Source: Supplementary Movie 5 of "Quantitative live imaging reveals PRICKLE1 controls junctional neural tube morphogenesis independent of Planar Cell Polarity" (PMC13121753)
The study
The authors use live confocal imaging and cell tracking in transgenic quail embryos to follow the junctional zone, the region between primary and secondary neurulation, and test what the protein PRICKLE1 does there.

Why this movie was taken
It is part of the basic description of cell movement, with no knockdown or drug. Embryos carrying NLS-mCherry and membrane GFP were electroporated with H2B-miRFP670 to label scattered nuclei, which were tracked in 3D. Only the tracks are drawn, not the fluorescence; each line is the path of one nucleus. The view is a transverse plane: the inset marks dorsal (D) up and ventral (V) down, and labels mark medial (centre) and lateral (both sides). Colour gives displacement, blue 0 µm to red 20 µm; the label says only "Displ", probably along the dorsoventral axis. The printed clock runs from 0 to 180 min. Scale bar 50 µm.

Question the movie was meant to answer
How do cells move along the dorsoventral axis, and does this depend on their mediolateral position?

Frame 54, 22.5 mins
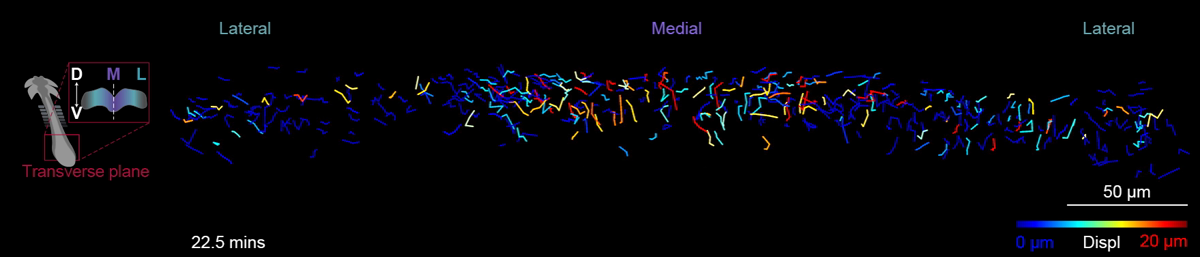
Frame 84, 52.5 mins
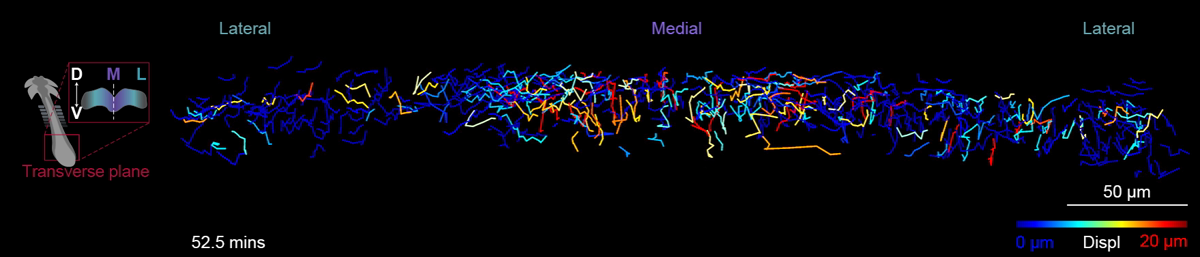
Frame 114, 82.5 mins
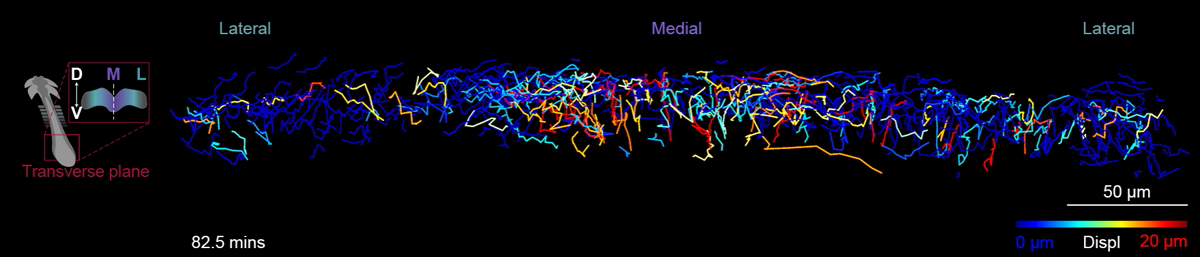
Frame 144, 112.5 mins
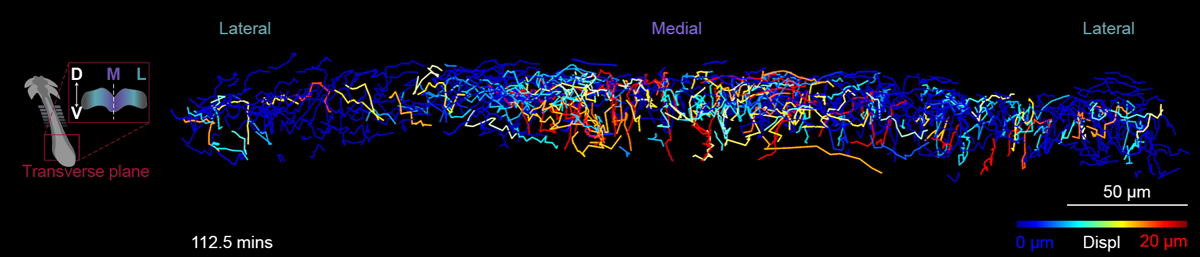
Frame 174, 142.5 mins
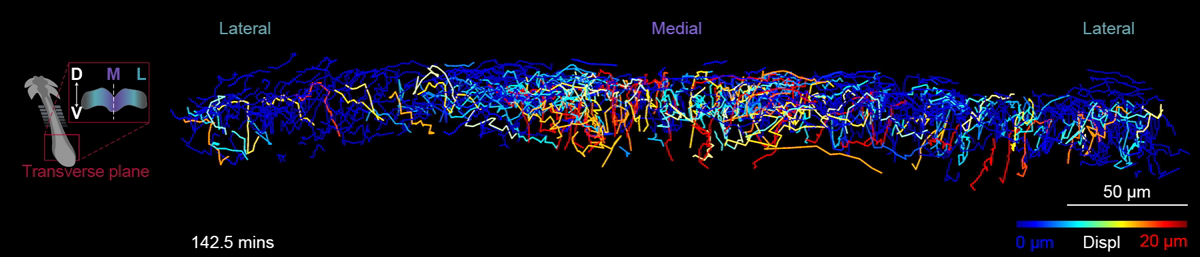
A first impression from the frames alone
Medial descent may partly be passive thickening driven by convergence, not only ingression. Seen: lateral nuclei converge at about 11 µm/h per side, and medial nuclei sink at about 8 µm/h. Inference: the tracked layer is very roughly 50 µm deep, so two-sided inflow at that rate would add about a fifth per hour to the cross-section of a 100 µm wide medial zone if it applied at the zone's edges. That material must deepen the tissue, leave along the body axis (hidden in this view) or pass into another layer. Simple deepening would push nuclei ventrally at rates close to those measured, with no cell leaving the epithelium. The intermingled fast and slow neighbours and the sudden drops argue against deepening as the whole cause. The background does not separate the two contributions.

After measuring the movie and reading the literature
Midline sinking balances inflow; passive cause not shown
In one quail embryo, cell nuclei near the midline sink about as fast as needed to make room for cells arriving from both sides, but in one knockdown embryo cells still arrived and sank less, so inward squeezing alone probably does not explain the sinking.

What the claim needs and lacks comes first. Separating passive deepening from ingression needs tissue thickness over time and full 3D tracks; neither can be had from drawn tracks. Two partial substitutes, descent against depth and the spread of labelled depths, gave clear patterns in this movie but did not repeat in the Movie S6 control. I do not rest on them.

What is seen. Nuclei stream toward the midline at 6-9 um/h per side in all 8 bins beyond 30 um and sink at 5-7 um/h within 30 um of it, in one embryo; synthetic movies set the error at about 2.4 um/h or less per bin. The reader's 11 and 8 are somewhat high. Inward speed is fairly flat across the flanks and collapses near the midline, compressing that strip by about 0.22 per hour. Movie S2 shows no lengthening there. The first reader's arithmetic therefore holds: inflow is large enough to account for mean descent.

What is not shown is cause. Volume must balance whether cells deepen together or leave the epithelium singly. Perturbations separate these better. In Movie S6, one embryo each, knockdown cells still arrive at about 6 um/h while descent is 0.6 against 3.1 um/h. Across nine choices of midline the descent difference excludes zero in 9 of 9 at 50 um and 9 of 9 at 70 um, but in 2 of 9 at 30 um; medial compression does not differ in 26 of 27 comparisons. The paper's pooled plots, three embryos per group, point the same way: inflow is not significantly reduced in 4 of the 5 medial-half bins, descent is significantly reduced in 4 of 5. Blocking myosin only medially leaves 44% of lateral inflow and 11% of descent. The authors conclude that ingression makes room for convergence.

Against my reading: descent is mostly slow, large drops add little, medial scatter is no greater than lateral, and the knockdown interval reaches 2.3 um/h. Passive thickening as the main cause is unlikely (about 7%); a share of a third or more remains possible (about 20%).

Both rates are already in Figs. 1h and 3c. Supplementary Fig. 3 answers bulk drift, not thickening under a fixed surface. Convergent thickening is known in Xenopus. What is left is a rough volume budget in one embryo and a caution that net ventral displacement is not a count of ingressing cells. Membrane-GFP thickness over time in control and knockdown embryos would settle it.

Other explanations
1. Mixed mechanism with a thickening share of a third or more (about 20%). For: slow continuous descent, volume balance, and a KD interval up to 2.3 um/h. Against: the KD point value is about a fifth of control and 11% remains after azidoblebbistatin.
2. Passive thickening as dominant cause (about 7%). For: du/dx -0.22 per h, no axial extension, depth-graded descent in the main movie. Against: KD inflow with reduced descent, azidoblebbistatin, and no median deepening in the S6 control although it descends.
3. Whole-tissue drift, grooving or other (about 3%). Against: drift was corrected, the surface is reported stationary, and lateral descent is near zero.
4. Relinking artefact. Against: synthetic controls and agreement with published mean descent. It does limit the depth slope and values below about 2.4 um/h, so the KD value is a point near the noise floor.
5. Axial extension absorbs the inflow. Not supported in one control (S2); untested in KD.

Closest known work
Nearest opened: PMC13121753 (source): same tissue and rates, with the causal direction tested by medial myosin inhibition. Left as new: only a rough volume budget in one embryo.
PMC9064293 (Shook 2022, passages read): convergent thickening without extension in Xenopus marginal zone, with the suggestion that versions could converge amniote epiblast toward the streak before ingression. Same kinematic idea; different animal, and active rather than passive.
PMC11087055 (Asai 2024, passages read): discusses intercalation and ingression as drivers of avian streak flows; earlier stage, no thickness budget in the passages read.
Abstracts only: PMC5896886 (convergent thickening forces, Xenopus), PMC4029171 (self-amplifying ingression, chick), PMC10171865 (apical-constriction ingression, mouse).

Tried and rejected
First segmentation without colour splitting linked too few long tracks and was replaced by one tested on synthetic tracks. Track colour was not used as the displacement readout, because the drawn palette passes through white and the printed bar through green. Start-depth and mid-step-depth regressions carry opposite biases. Excess medial scatter as proof of ingression: rejected. Deep-edge and surface-emptying argument against stretch: withdrawn, because it did not repeat in the S6 control. The nominal S6 midline did not match the control's flow and was refitted; with the nominal midline the KD central bin showed 1.8 +/- 1.0 um/h descent, which goes against a clean loss of descent. An earlier reading that KD compression exceeds control is dropped: 26 of 27 pairings show no difference.

